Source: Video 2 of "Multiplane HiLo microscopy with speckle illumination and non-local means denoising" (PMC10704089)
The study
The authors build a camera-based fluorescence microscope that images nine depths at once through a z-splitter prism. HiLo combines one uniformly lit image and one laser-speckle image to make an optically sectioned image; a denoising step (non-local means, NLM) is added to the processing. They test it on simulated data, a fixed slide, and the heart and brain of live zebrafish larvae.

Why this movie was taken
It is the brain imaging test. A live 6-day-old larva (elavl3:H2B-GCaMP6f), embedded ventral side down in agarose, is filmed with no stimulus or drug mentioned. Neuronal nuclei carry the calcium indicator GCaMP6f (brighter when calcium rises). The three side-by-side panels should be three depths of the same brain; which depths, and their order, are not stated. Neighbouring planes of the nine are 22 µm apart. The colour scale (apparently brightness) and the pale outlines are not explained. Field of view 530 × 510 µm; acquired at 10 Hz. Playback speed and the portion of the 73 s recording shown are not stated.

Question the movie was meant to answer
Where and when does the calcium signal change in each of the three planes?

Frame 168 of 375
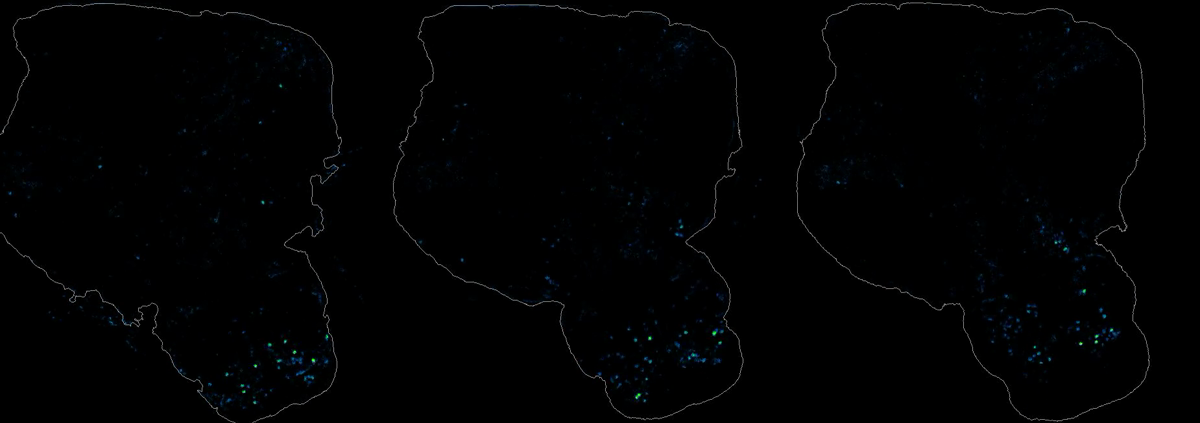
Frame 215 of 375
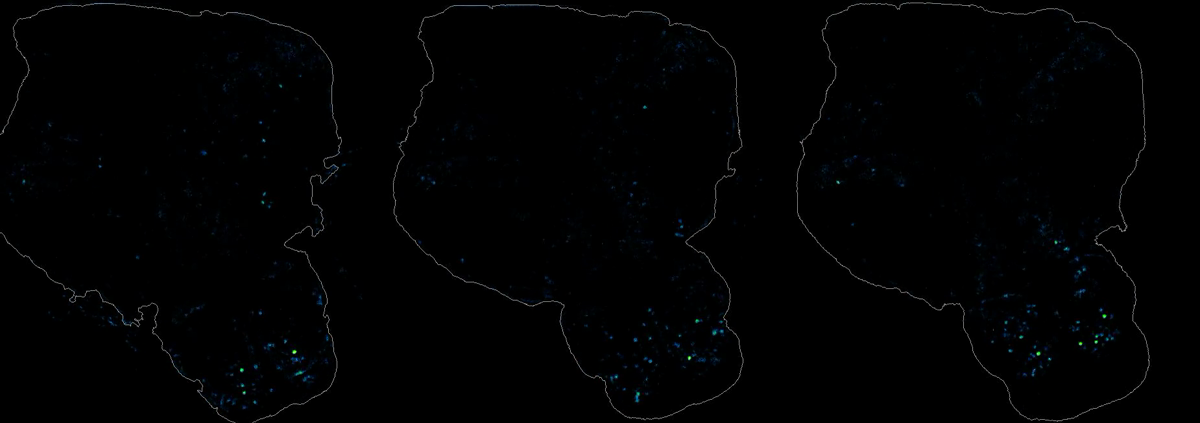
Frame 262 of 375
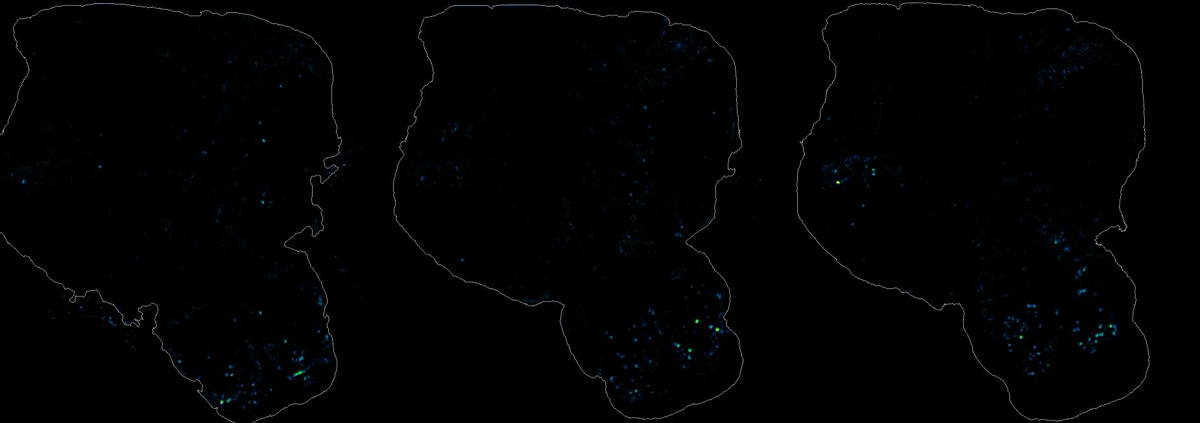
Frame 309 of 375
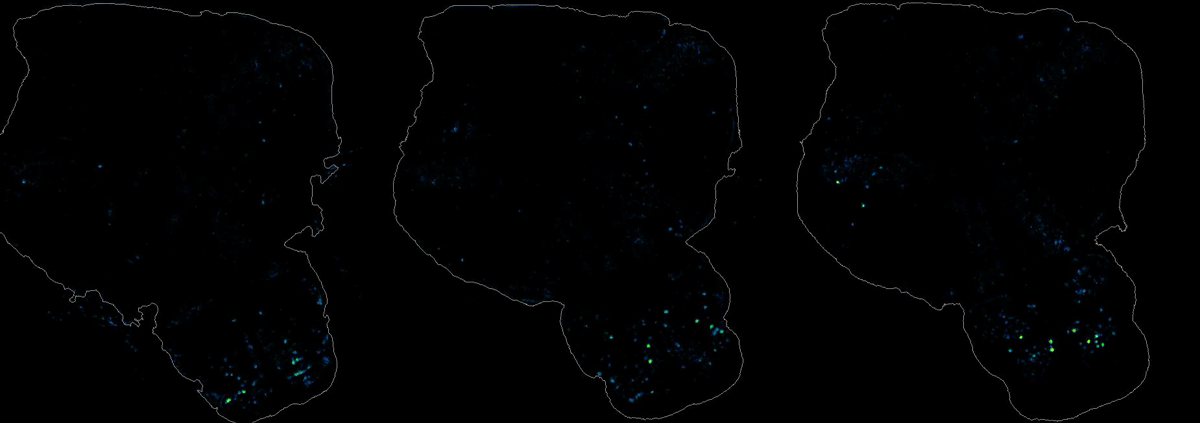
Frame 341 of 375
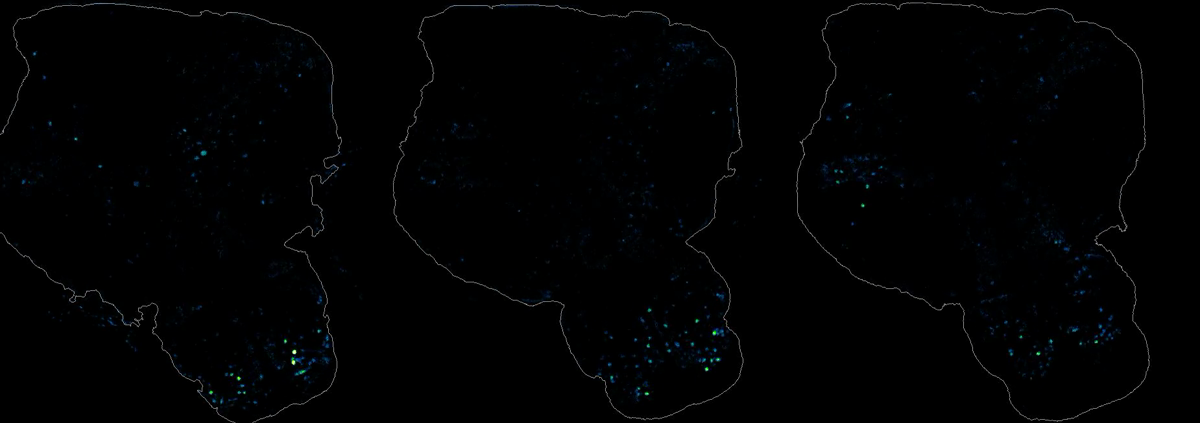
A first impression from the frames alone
A one-sided patch builds up and lasts after the surge while its leading cells change. Frames show a nearly dark area gain one neuron at about 160-171, strengthen through 215-262, fill with dim neighbours, then pass its strongest signal to another cell by 309. No comparably bright patch appears on the other side. It runs opposite to the brain-wide decline, so bleaching or general fading cannot explain it. Inference: a persistent local assembly or a unilateral input, for example one eye or local drive. Spontaneous tectal assemblies are known from other work, but many are brief, so the long duration deserves measurement.

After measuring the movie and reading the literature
One-sided midbrain patch brightens; movement not excluded
In one resting larval zebrafish, 13 of 15 detected cells at the back of one visual midbrain lobe brightened at staggered times and 9 of those were still bright at the end, but that lobe's tissue texture also shifted slightly at the same time, so rising activity and small local movement cannot be fully separated.

The optic tectum is the larva's visual midbrain. In the right-hand panel, which Fig. 6 suggests is plane z6, the caudal cell layer of one lobe is dim for 30 s and then brightens. The file spans the full 73 s, as matching a published trace shows. Of 15 cells detected in and just below the layer, 13 first reach half-maximum after frame 160, and 9 of these are still above half at the end; outside the patch the figures are 80 of 586, then 25. Starts are staggered from about 32 to 62 s. The first leader fades and a cell in the neuropil overtakes it at frame 318, a little later than the first reader said. Mean brightness goes from 1.22 to 3.24. The patch has the largest gain of 1,109 same-size windows, and none of the 1,061 that do not overlap it equals it. The other lobe rises by 0.15 in the same plane and 0.40 in the middle one, so one-sided is a matter of degree.

Is it activity? I cannot say firmly. The first reader named slow focus drift as what would weaken the reading, and that test came out partly against it. The lobe's dim texture changes at all three depths as the patch appears (noise-corrected correlation 0.43-0.59, mirror 0.89-0.92). A fit finds a like-signed displacement of about half a micrometre at all three, but not in the adjoining cerebellum or the mirror lobe. New bright neighbours may bias that fit, and axial movement cannot be measured with planes 22 um apart. For activity: one cell rises and falls while neighbours hold or keep rising, the earlier texture is kept in the patch plane with the new pattern added, and spots do not sharpen as they brighten. I put activity at about 55% and local movement at about 40%.

What is untested: the cause. Steady input to one eye, spontaneous local drive and light stress all remain possible. Co-firing is not shown, since fast fluctuations are uncorrelated. Slow cells and late gains also occur elsewhere (75 and 53 of 586), and a clustering test was not significant.

The source paper marks these neurons by position but gives them no time course. The nearest known result is local tectal bursts of 2.5 +/- 3 s followed by suppression (PMC10030118). A half-minute build-up would be an unusually long relative. With one event, one fish and no second brain movie, it is a lead for recordings with finer depth spacing and eye tracking.

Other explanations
1) Local movement or axial creep of this lobe, about 40% as the main cause. For: texture change and like-signed small displacement at three depths, timed with onset; smooth traces. Against: unequal cell courses, early texture retained in the patch plane, unchanged spot width. In the middle panel early texture fell to 0.66-0.85, which fits some movement.
2) Bleaching, colour rescale or denoising, about 3%. Against: opposite sign to the early decline and empty background unchanged. The black cut-off may exaggerate filling-in of dim cells.
Within the activity reading, not separable:
3) Steady input from one eye. Retinal input is contralateral and azimuth maps along the rostro-caudal axis. No stimulus is reported; eyes and stray light were not tracked. Untested.
4) Spontaneous local drive. Untested.
5) Light-induced stress raising calcium. Some cells recover, which argues against damage. Untested.
6) Part of a wider late change: 53 of 586 outside cells also gain late, many in forebrain, some in the other tectum.

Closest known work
Nearest: PMC10030118 (opened), eLife 2023, spontaneous local tectal bursts in larvae. Same: local unstimulated activity in the periventricular layer. Differs: 2.5 +/- 3 s (power-law durations), most spiking in about 1 s, then tens of seconds of suppression; here a build-up of about 30 s. It notes that recurrent excitation with long-range inhibition gives stable 'blobs' in theory. Left as new: only the slow staggered build-up, if it is activity.
PMC6021757 (opened), review: compact spontaneous tectal assemblies, attractor-like; no tens-of-seconds build-up in the passages read.
PMC6557330 (opened): sustained tectal responses to looming; evoked.
PMC8260785 (opened): ramping cells with nuclear GCaMP6f; hindbrain, multiple seconds.
PMC8075578 (opened): spontaneous and evoked assemblies; nothing relevant in the passages found.
Romano 2015: the PMC id tried was not in the collection; known only through the review.

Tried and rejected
Whole-panel sideways drift: none. Global brightness change: none that fits. Spot width or position change: same as forebrain. Loss of early dim texture: not in the patch plane, partial in the middle plane. The same measure finds loss in medial tectum, so it can detect it. Local displacement: NOT rejected; small like-signed shifts at three depths, and an injected +0.3 px was recovered as 0.26-0.39. Chance choice of region: rejected by the window scan. Clustering permutation: not significant. Synchrony: none. First mirror measure included the drawn outline and was redone. The leader change 'by 309' is f318.

